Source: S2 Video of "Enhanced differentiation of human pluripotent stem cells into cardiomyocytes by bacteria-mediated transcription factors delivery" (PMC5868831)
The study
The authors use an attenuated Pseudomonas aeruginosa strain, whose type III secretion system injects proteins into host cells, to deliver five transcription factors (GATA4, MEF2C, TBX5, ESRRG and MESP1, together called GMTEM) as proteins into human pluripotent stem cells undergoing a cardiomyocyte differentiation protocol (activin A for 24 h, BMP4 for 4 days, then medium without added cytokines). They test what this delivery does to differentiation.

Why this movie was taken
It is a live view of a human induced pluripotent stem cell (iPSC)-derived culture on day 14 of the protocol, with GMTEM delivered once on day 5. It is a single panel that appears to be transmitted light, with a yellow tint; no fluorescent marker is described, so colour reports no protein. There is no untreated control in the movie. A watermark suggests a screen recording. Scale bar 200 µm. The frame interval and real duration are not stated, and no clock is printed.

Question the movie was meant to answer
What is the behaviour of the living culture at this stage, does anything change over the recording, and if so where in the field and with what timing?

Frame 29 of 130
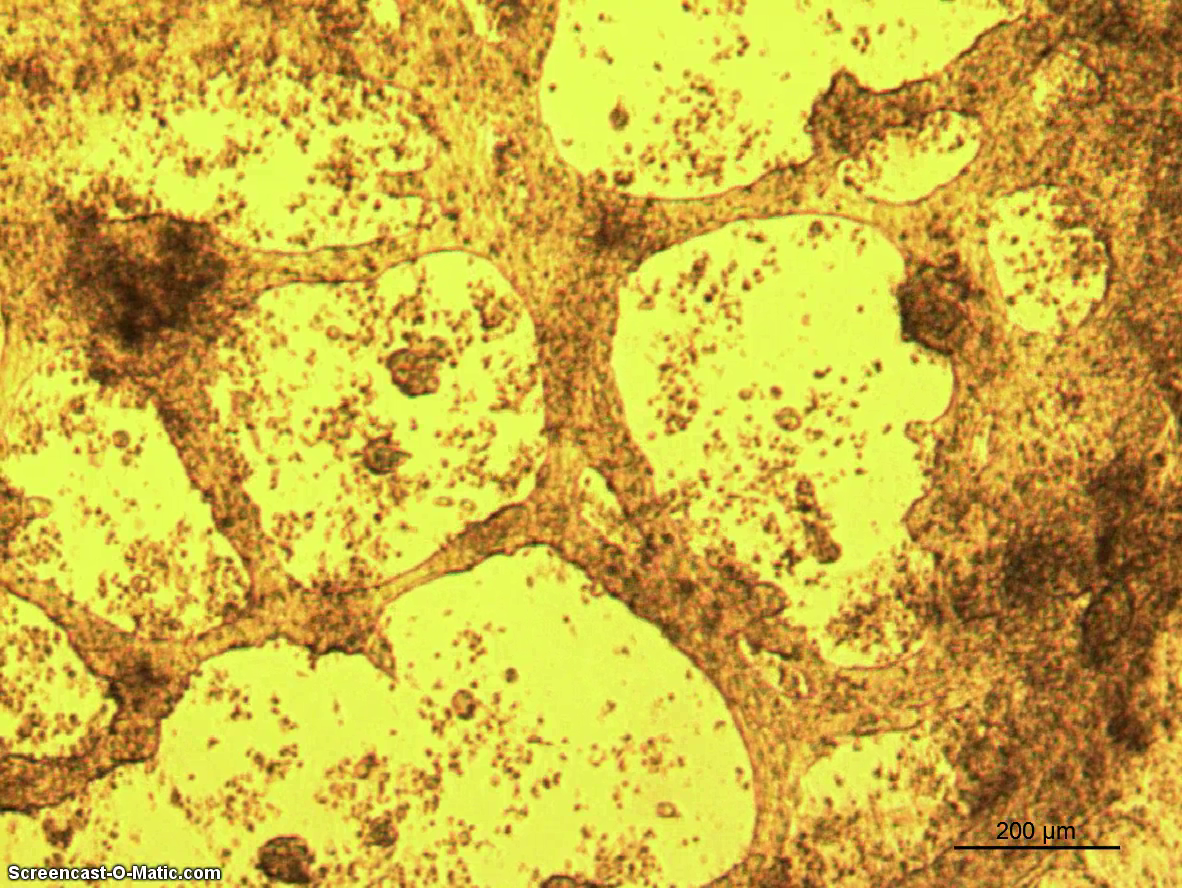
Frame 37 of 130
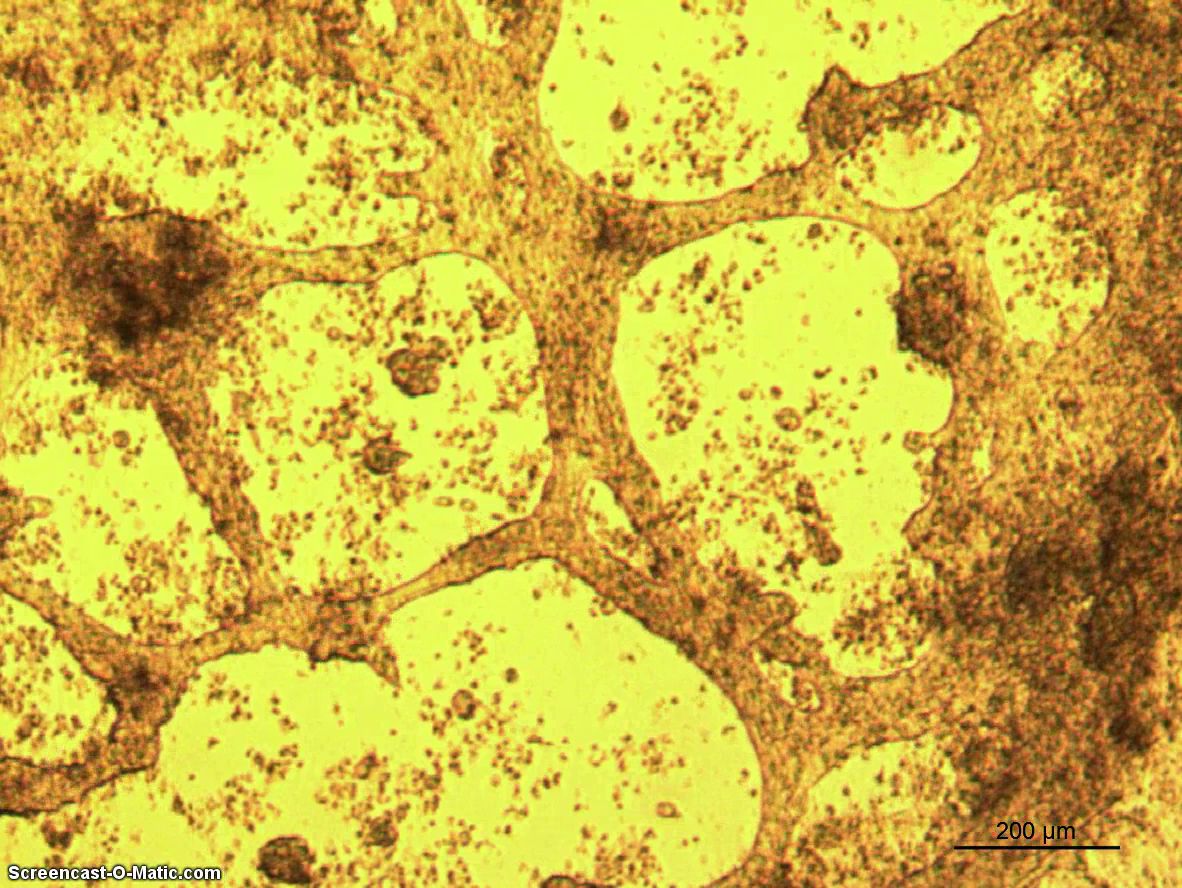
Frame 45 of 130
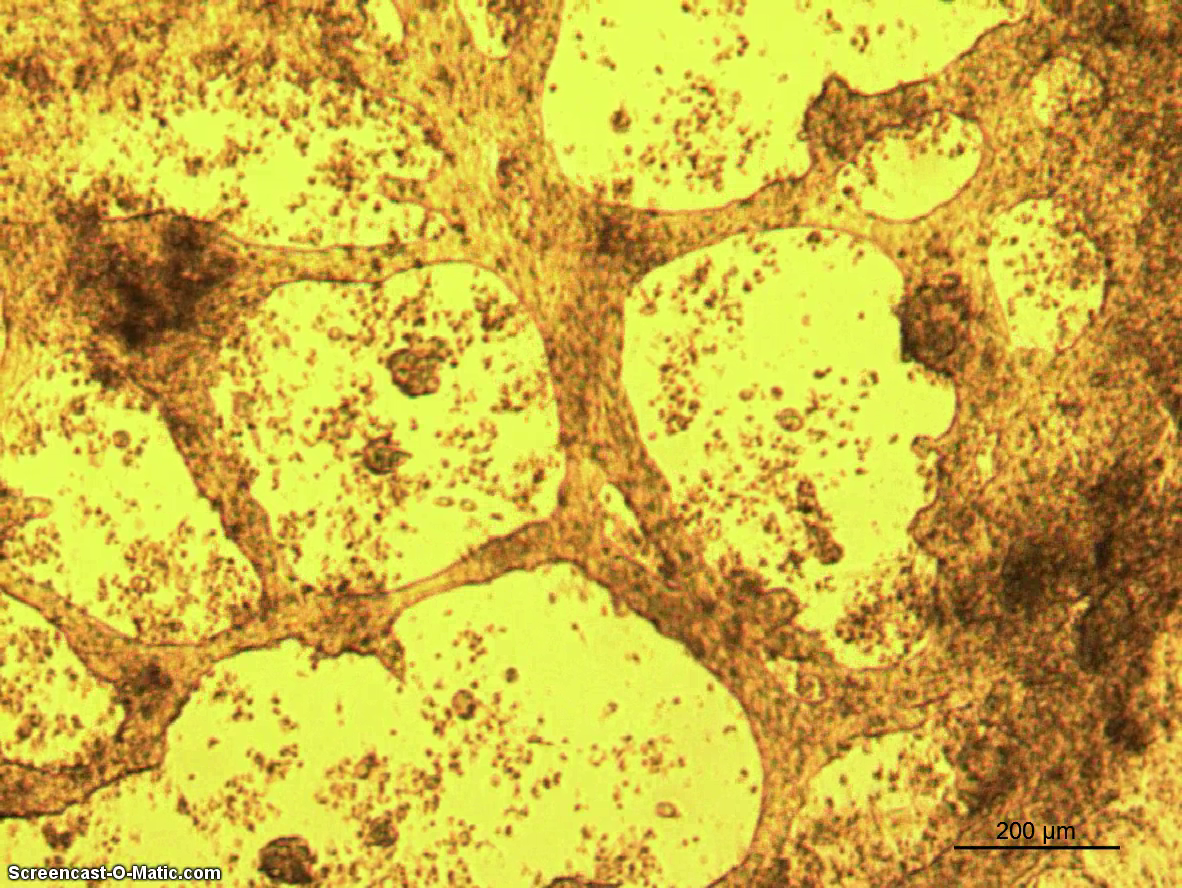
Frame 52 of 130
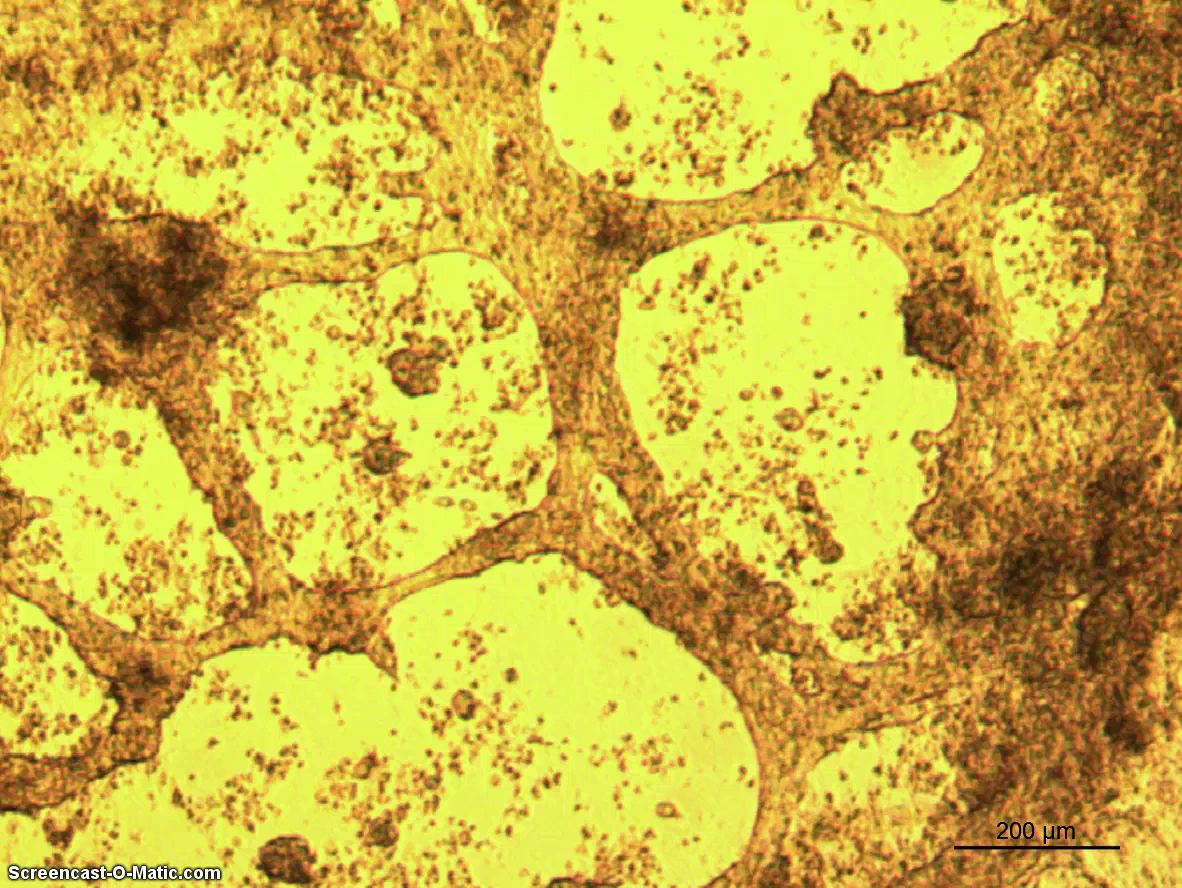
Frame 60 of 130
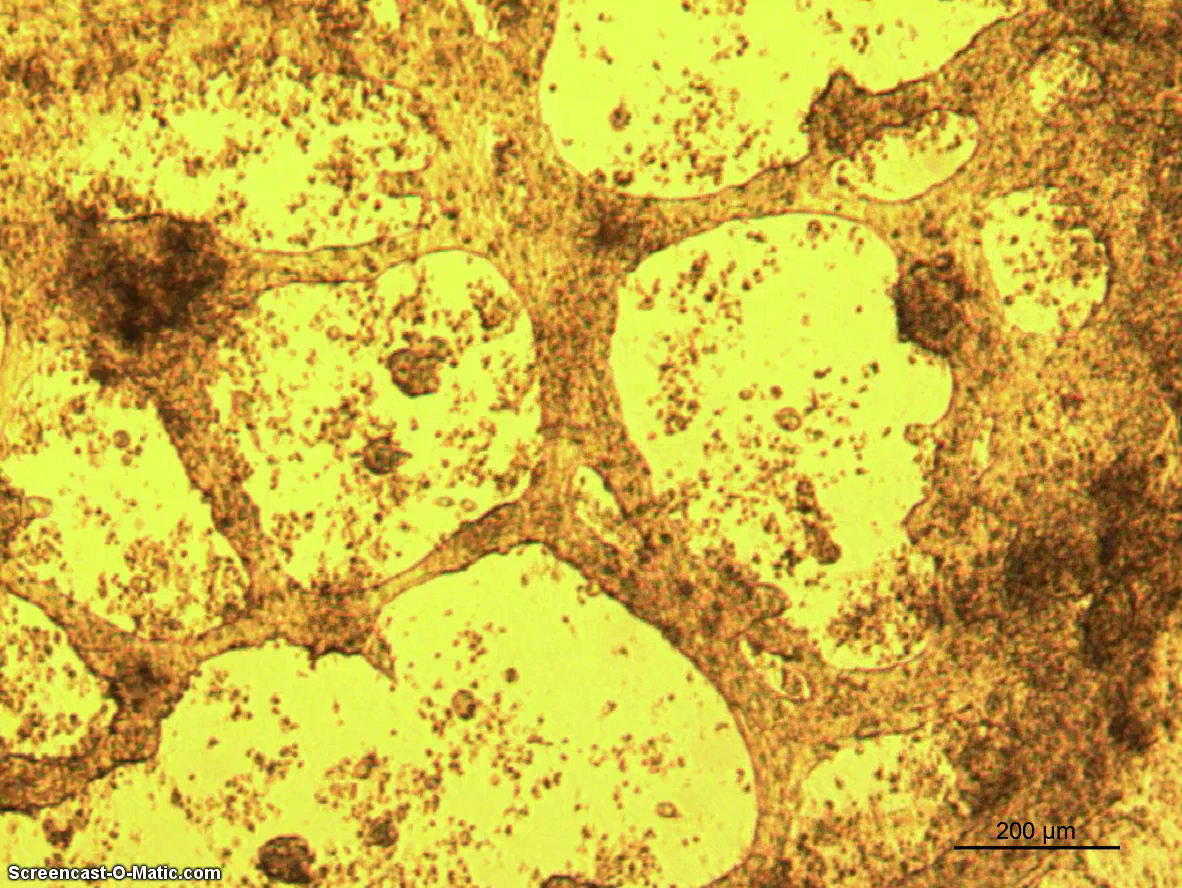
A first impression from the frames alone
The 'second stage of relaxation' may be a second, opposing contraction: the junction passes its pre-beat resting position and then returns. The notes and summary call the delayed movement late relaxation. Their own distances suggest otherwise. In the beats that start from a pause (second and fourth), the junction is pulled about 26-27 µm, and the first recoil returns about 28-33 µm. The tissue is therefore already near its pre-beat pause position during the near-still plateau; frames 22, 41, 52, 92 and 103 look alike at the junction. About 10-12 frames after onset it moves another 15-25 µm up and left, then comes back about 20 µm when no new beat intervenes (frames 32-38, 84-89). At this scale tissue in fluid has negligible inertia, so passive recoil should approach rest without this kind of excursion and return. A plausible inference is that tissue above and to the left, perhaps beyond the field, contracts more slowly and later, then lets go. That would make the network a tug-of-war between two domains coupled at a fixed delay. It would also explain why the lower-left strands swing farther left and why the gaps in the sheet open. Against it, the debris pocket's lower lip moves down while the mound rises, which also fits late relengthening of the sheet. The pause might also be a state of residual tone rather than true rest.

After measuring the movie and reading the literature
Late heart-tissue swing fits staggered letting-go
In one beating culture of stem-cell-derived human heart muscle, a strand junction swings past its resting place late in each beat, most simply because one side lets go while the other is still shortened from the same beat; a second contraction is not needed but was not directly ruled out.

What is missing comes first. The movie has no calcium, voltage or force signal, no cut strand and no clock, so whether the upper tissue is activated once or twice cannot be tested. It is one field of one culture, and says nothing about the delivered factors.

The culture is a net of muscle strands around cell-free holes. The junction's late movement is real: the debris is still, while the junction is pulled down-right, recoils, waits, then swings 23-26 µm beyond its pause position in 4 of 4 completed cycles. It returns to rest in the 2 cycles that include a pause. The first reader was right that simple recoil should not do this.

The case for a second contraction assumed that the waiting position is rest. Along the pull axis it nearly is, but the junction lies 10 µm to one side, the lower-right sheet is still displaced about 15 µm, and 197-200 of 345 tissue cells are short. The wait is a hold between regions that are all shortened.

Contraction starts lower right and spreads up and left within about 5 frames. Release follows the same order (rho 0.83, 0.61 and 0.58 in the three beats measured). When the junction is furthest out, 98-112 cells have let go while 71-77 are still short, and only 7-10 are newly short. The sheet starts to lengthen 2 frames before the upper path shortens further in 5 of 5 beats at a 3 µm threshold, though they tie in 2 of 5 at 1.5 µm.

The simplest inference is staggered release: upper and left tissue, still holding from the same beat, drags the yielding sheet past rest and then lets go. Against it, the upper path shortens 10 µm more, the left path 15 µm, and 23-29 of 345 cells deepen. Loss of load explains this, but a minor late contraction also could.

I narrowed one claim. Beat 1 suggested that release spreads twice as slowly as contraction. Beats 2 and 4 do not show it, nor does beat 1 when limited to the same cells; the extra holding time is confined to the late-activated left tissue.

In S1 release also keeps contraction order, in 122-126 of 394 cells over 3 cycles, but crossing rest is untestable.

The source paper reports only spontaneous contraction; Figs 3-6 hold no motion data. The nearest paper, PMC9299844, already shows multiphasic motion from unequal neighbours. What remains is a clear tissue-scale example.

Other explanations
1) Second, later contraction above/left (first reader), about 0.1. For: 24-26 µm past rest in 4 of 4 cycles; upper path deepens 10 µm; 23-29 of 345 cells deepen. Against: that tissue is already short on the plateau (beat 1: dark mass -3.9%, top strand about -3.3%); only 7-10 of 345 cells are newly short; sheet release comes first or ties. Not excluded without calcium imaging.

2) Late contraction confined to the left bridge or lower-left strand end, as a minor addition, about 0.1 (can coexist). For: left path -15 µm; strand-end patch goes from about 0 to -3.0% at frame 32 and -3.7% at frame 62. Against: the path sum hides a left segment already short and a thin bridge stretched +8% that recoils; it follows sheet release in 4 of 4 beats. Frames show the bridge shorter and thicker, which does not decide.

3) Passive late relaxation of one sheet alone, about 0.03: passive recoil should not cross rest by 25 µm and return (inference from negligible inertia).

4) Plateau as 'residual tone': correct in effect, and part of the best explanation, since about 200 of 345 cells stay short.

5) Pull from outside the field: cannot be tested; tissue in the field is sufficient.

6) Drift, focus or display artefact, below 0.02.

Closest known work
Nearest: PMC9299844 (opened). hiPSC-CM monolayers on rigid surfaces show multiphasic contraction despite identical action potentials; in its model unlike cells in series shorten and stretch each other. Same: extra motion phases in one beat from unequal neighbours. Differs: monolayer regions and model cell clusters, attributed to the rigid substrate and calcium differences within the high-calcium phase. What is left as new here is a tissue-scale example with strain maps: ordered release across a strand network carrying a junction about 25 µm past rest.

PMC7511828 (opened): contraction and relaxation waves with fast and slow relaxation in hiPSC-CM sheets, relaxation starting at the sheet centre or the paced site; possible passive stretch. Differs: no overshoot past rest in the passages read.

PMC4821177 (opened): review of mechanically coupled muscle pairs with activation delay. Same principle in isolated muscles and models.

PMC10716988 (not opened; abstract): early-activated heart wall shortens then shows rebound stretch. Analogous at organ scale.

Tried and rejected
- My earlier general claim that release spreads at twice the contraction spread: narrowed to the late-activated cells, because it is absent in beats 2 and 4 and in the matched subset of beat 1.
- Half-contraction times of beat 3: failed (rho 0.21, implausible values), because tissue had not relaxed.
- Brightness as a contraction readout: mostly within a few percent, not decisive.
- Pooled release-to-next-contraction timing in the main movie (spread ratio 1.14-1.43, slopes 0.71-1.54): mixes released and stretched cells and cycles with and without a pause, so not the main measure; it gives less spread than beat 1 alone.
- S1 lower right: 0-1 of 157 cells measurable.
- Further searches gave no closer match.

